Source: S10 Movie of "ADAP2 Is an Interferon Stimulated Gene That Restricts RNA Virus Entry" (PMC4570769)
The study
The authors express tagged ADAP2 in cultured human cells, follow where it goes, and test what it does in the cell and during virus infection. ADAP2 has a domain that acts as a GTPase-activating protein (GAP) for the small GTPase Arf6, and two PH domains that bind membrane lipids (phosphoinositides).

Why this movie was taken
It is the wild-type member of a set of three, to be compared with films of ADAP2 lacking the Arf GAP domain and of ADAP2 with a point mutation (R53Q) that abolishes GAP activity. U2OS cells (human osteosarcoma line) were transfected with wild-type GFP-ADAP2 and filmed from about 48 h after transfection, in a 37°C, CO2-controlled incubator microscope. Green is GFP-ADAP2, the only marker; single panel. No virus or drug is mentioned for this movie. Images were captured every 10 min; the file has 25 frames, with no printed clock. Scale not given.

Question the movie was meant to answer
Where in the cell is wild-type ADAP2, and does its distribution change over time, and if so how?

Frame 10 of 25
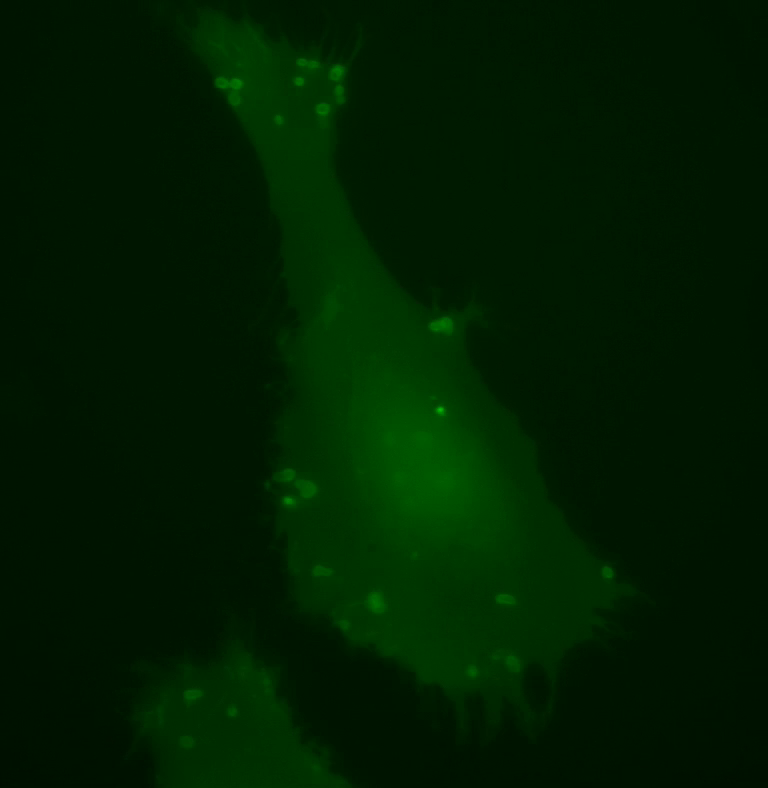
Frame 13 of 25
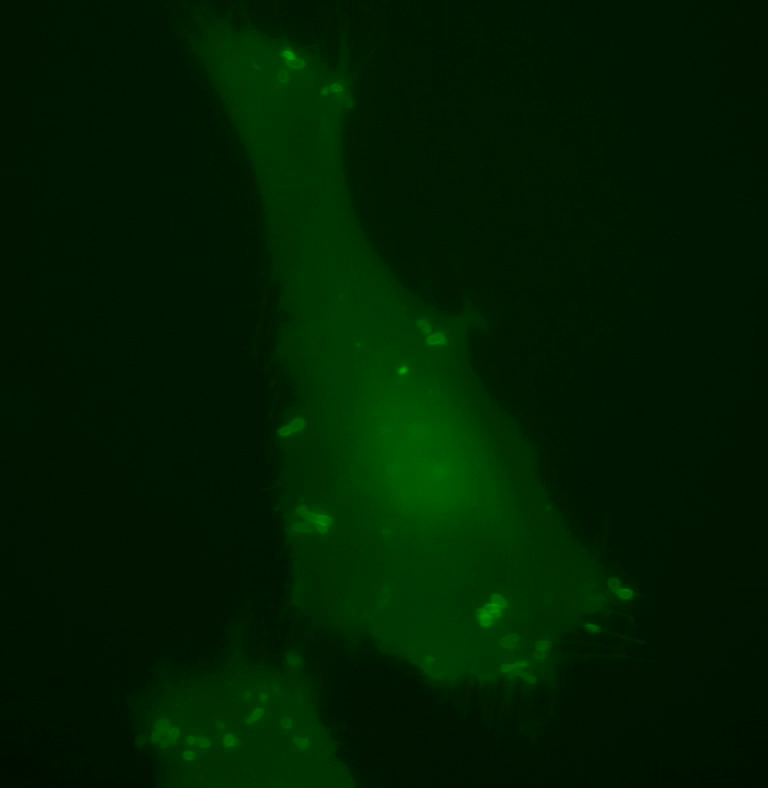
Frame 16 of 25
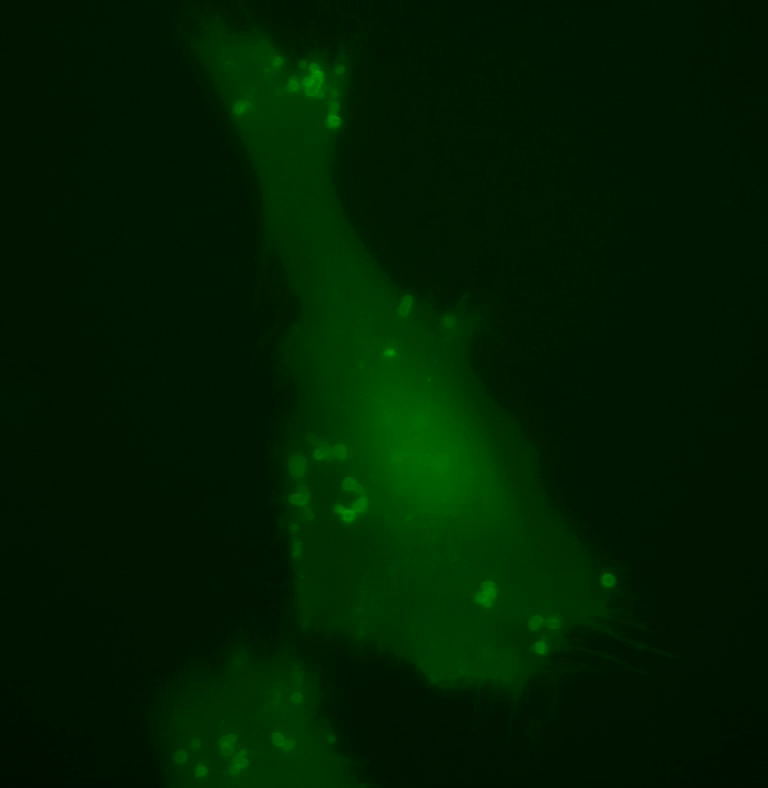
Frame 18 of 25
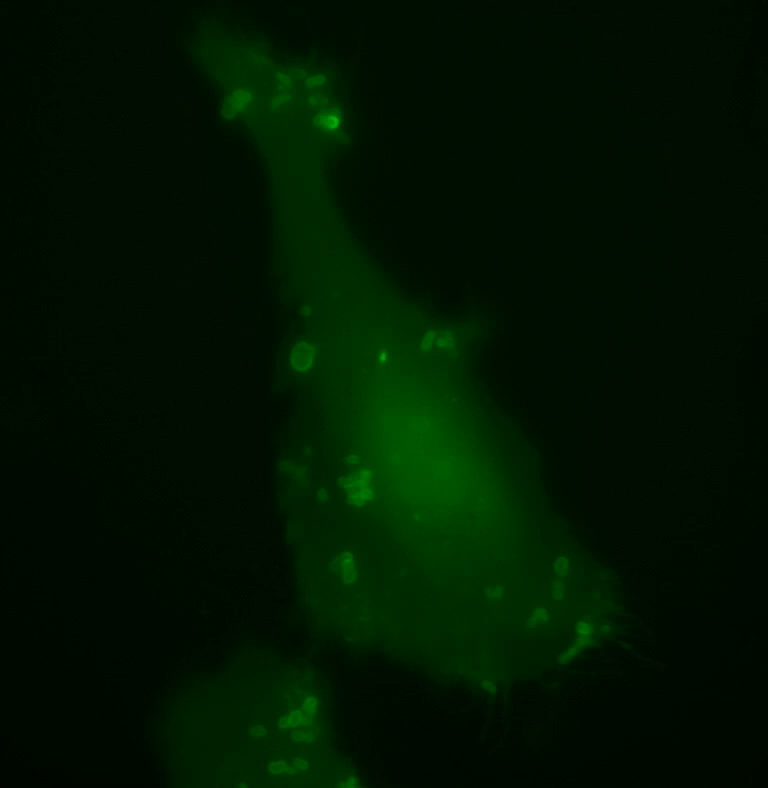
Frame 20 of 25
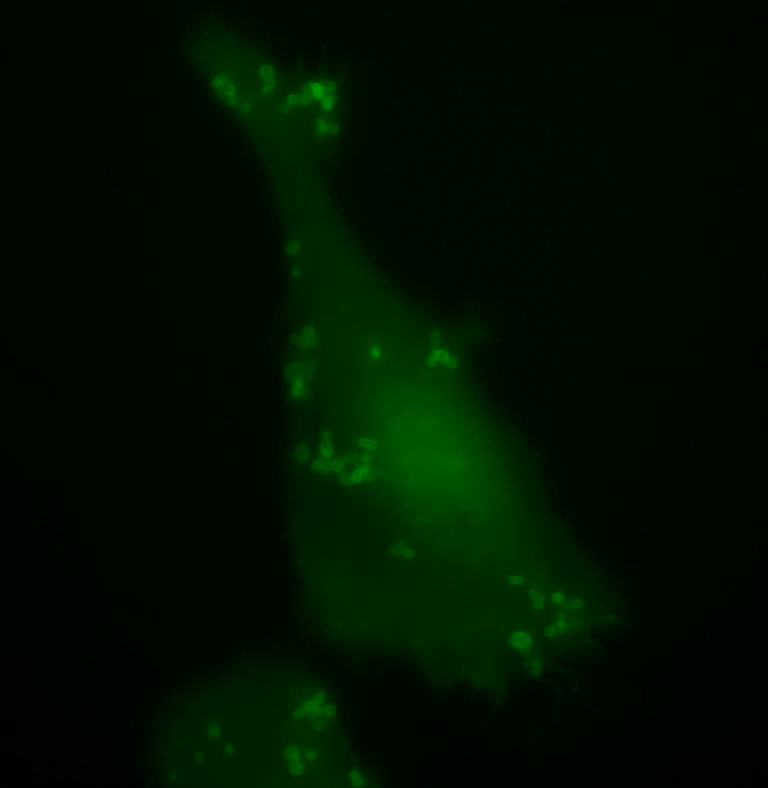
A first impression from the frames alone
Some multi-ring groups may form by one compartment dividing in place, not only by vesicles gathering. The notes read the rosettes as vesicles that travel together and tether. At two sites the group grows with few or no visible arrivals. Inside the far corner there is about one body, then two, three and at least four over frames 10-14. Below the nuclear region a single elongated body moves inward in frames 18-21 through largely empty cytoplasm, then becomes a multi-part group (frame 22) and a rounded group with internal rims (frame 23). A large vesicle that lobes or divides while keeping its coat would give this pattern. Arf GAP-family proteins are linked to coat and membrane remodelling, so this is plausible but inferred. Recruitment onto attached unlabelled vesicles, arrivals between 10-min frames, or a rotating group coming into view could also explain it.

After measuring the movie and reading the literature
Separate vesicles probably gather into one group
At one of two sites where a coated vesicle seemed to split in place, a separate vesicle can be seen close by and then touching it, so gathering is more likely; at the other the body was already double, and images ten minutes apart cannot tell which happened.

What is missing comes first. Telling gathering from division needs every added lobe tracked, or a lumen marker in 3D. This movie has one plane, one marker and ten-minute steps, so neither test can be run. Only 1 of about 3 added lobes at site A, and none at site B, has a partner seen approaching. Everything below concerns two sites in one cell.

The first reader proposed that some multi-ring ADAP2 groups form by one compartment dividing in place. Both groups are real; the premises, a single body and no visible arrivals, are weaker than stated.

In the far corner (A), a separate vesicle lies 38 px from the body in frame 11, and in frame 12 two bodies abut, the upper bilobed. In frame 10 the nearest match for that vesicle lies toward the edge, about 23 px away, rather than in the A body (about 42 px), though budding is not excluded. By frame 14 there are about four lobes and area has grown 4.6-fold. A simulated four-way split gives 1.20 to 1.66-fold and gathering 3.7-fold. Signal grew 6.8-fold, more than simulated gathering (4.7), and the frame 12 pair is 1.6 times brighter than its two parts in frame 11, so brightening or focus also contributes. An edge group breaks up while A gains at frames 12-13 with a flat regional total, but that total swings in later frames, so this is weak. The group fades over frames 15-18.

Below the nucleus (B), the body is bilobed in frame 17 and multi-rimmed in frame 18. Area dips to 202 px in frame 20 and reaches 669 in frame 23. From frame 18 signal rises 1.7-fold, like the main cell (1.8-fold). Tumbling and brightening are favoured, but the 1.45-fold area gain from frame 18 also fits a split, so B remains open.

Among five other movies, S3 shows one chain drawn together from separate rings with no split seen (by eye). S1 builds clumps but was not tracked; S2, S11 and S12 are uninformative here. Against my reading, one large vacuole in the last step of S3 becomes lobed with a dumbbell outline; saturation, touching neighbours, earlier reversible deformation and no later frame leave it unresolved.

The source paper reports vacuole clusters and shows this movie in Fig 6B without, in the passages read, saying how groups form. Macropinosome fusion, clustering and fragmentation are each described elsewhere. Gathering at A is probable, B is ambiguous, and division in place is not supported but not excluded. The cause is untested.

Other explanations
1. Division in place. For: single-looking start at A; B's 1.45-fold area gain from frame 18 lies within a simulated split (up to 1.66); most added lobes have no traced arrival. Against: A's 4.6-fold area; the separate vesicle at frame 11; B already bilobed at frame 17. Division followed by swelling, added membrane or re-labelling is not excluded. A about 10%, B about 15%.

2. Tumbling, focus and brightening of a pre-existing multi-part body. For: B shrinks to 202 px and regrows, and its 1.7-fold signal gain follows the main cell (1.8-fold). Against: final B area is 1.45 times frame 18, and 3.3 times frame 20. Favoured contributor at B (inferred); at A secondary, though the excess signal there suggests it acts too.

3. Coat recruited onto attached unlabelled vesicles. For: signal per px at A rises from 30 to 44. Against: no direct evidence; no membrane or DIC channel in S10. About 10%, untestable here.

4. Display or compression artefact. Offset jumps and blocks exist, but lobes persist over frames without saturation. Below 5%.

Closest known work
Nearest: PMC4570769 (source; passages and figures opened). Same protein and cells; ADAP2 vacuoles in large clusters are reported. Left as new: only a description of how one group (A) probably grows.

PMC4179697 (passages opened): review; a class III PI3K inhibitor blocks EEA1 recruitment and homotypic fusion of early macropinosomes. Same: macropinosomes meet. Differs: fusion, not persistent groups.

PMC7485983 (passages opened): infection-associated macropinosomes cluster through the exocyst via Rab8/Rab11. Same: clustering. Differs: driven by a bacterial effector in HeLa.

PMC9630563 (passages opened): review; large macropinosomes shrink and fragment into tubules and smaller vesicles in immune cells. The known form of the division idea; differs in giving small products with shrinkage.

PMC9203271 (passages opened): osmotic shrinkage facilitates vesicle budding from macropinosomes. Differs likewise.

PMC12347555 (opening seen in search only): ADAP2 in cardiomyocytes; not assessed.

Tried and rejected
Hough ring counting in S3 was unstable (2-7 rings per frame), so the chain is judged by eye and no count is claimed.

Summed signal as a conservation test is weak: simulated division raises thresholded signal 2.3-2.9-fold. Filled area was used instead; the simulation covers only one ring size, non-overlapping shapes and one blur.

The frame 12-13 mass balance is not proof: the regional total is unstable in later frames.

S11 and S12 as controls: S12 shows few rings, and S11 shows bright unresolved bodies at the gain used, so neither separates division from gathering. S4-S9 were not opened (limit of five).

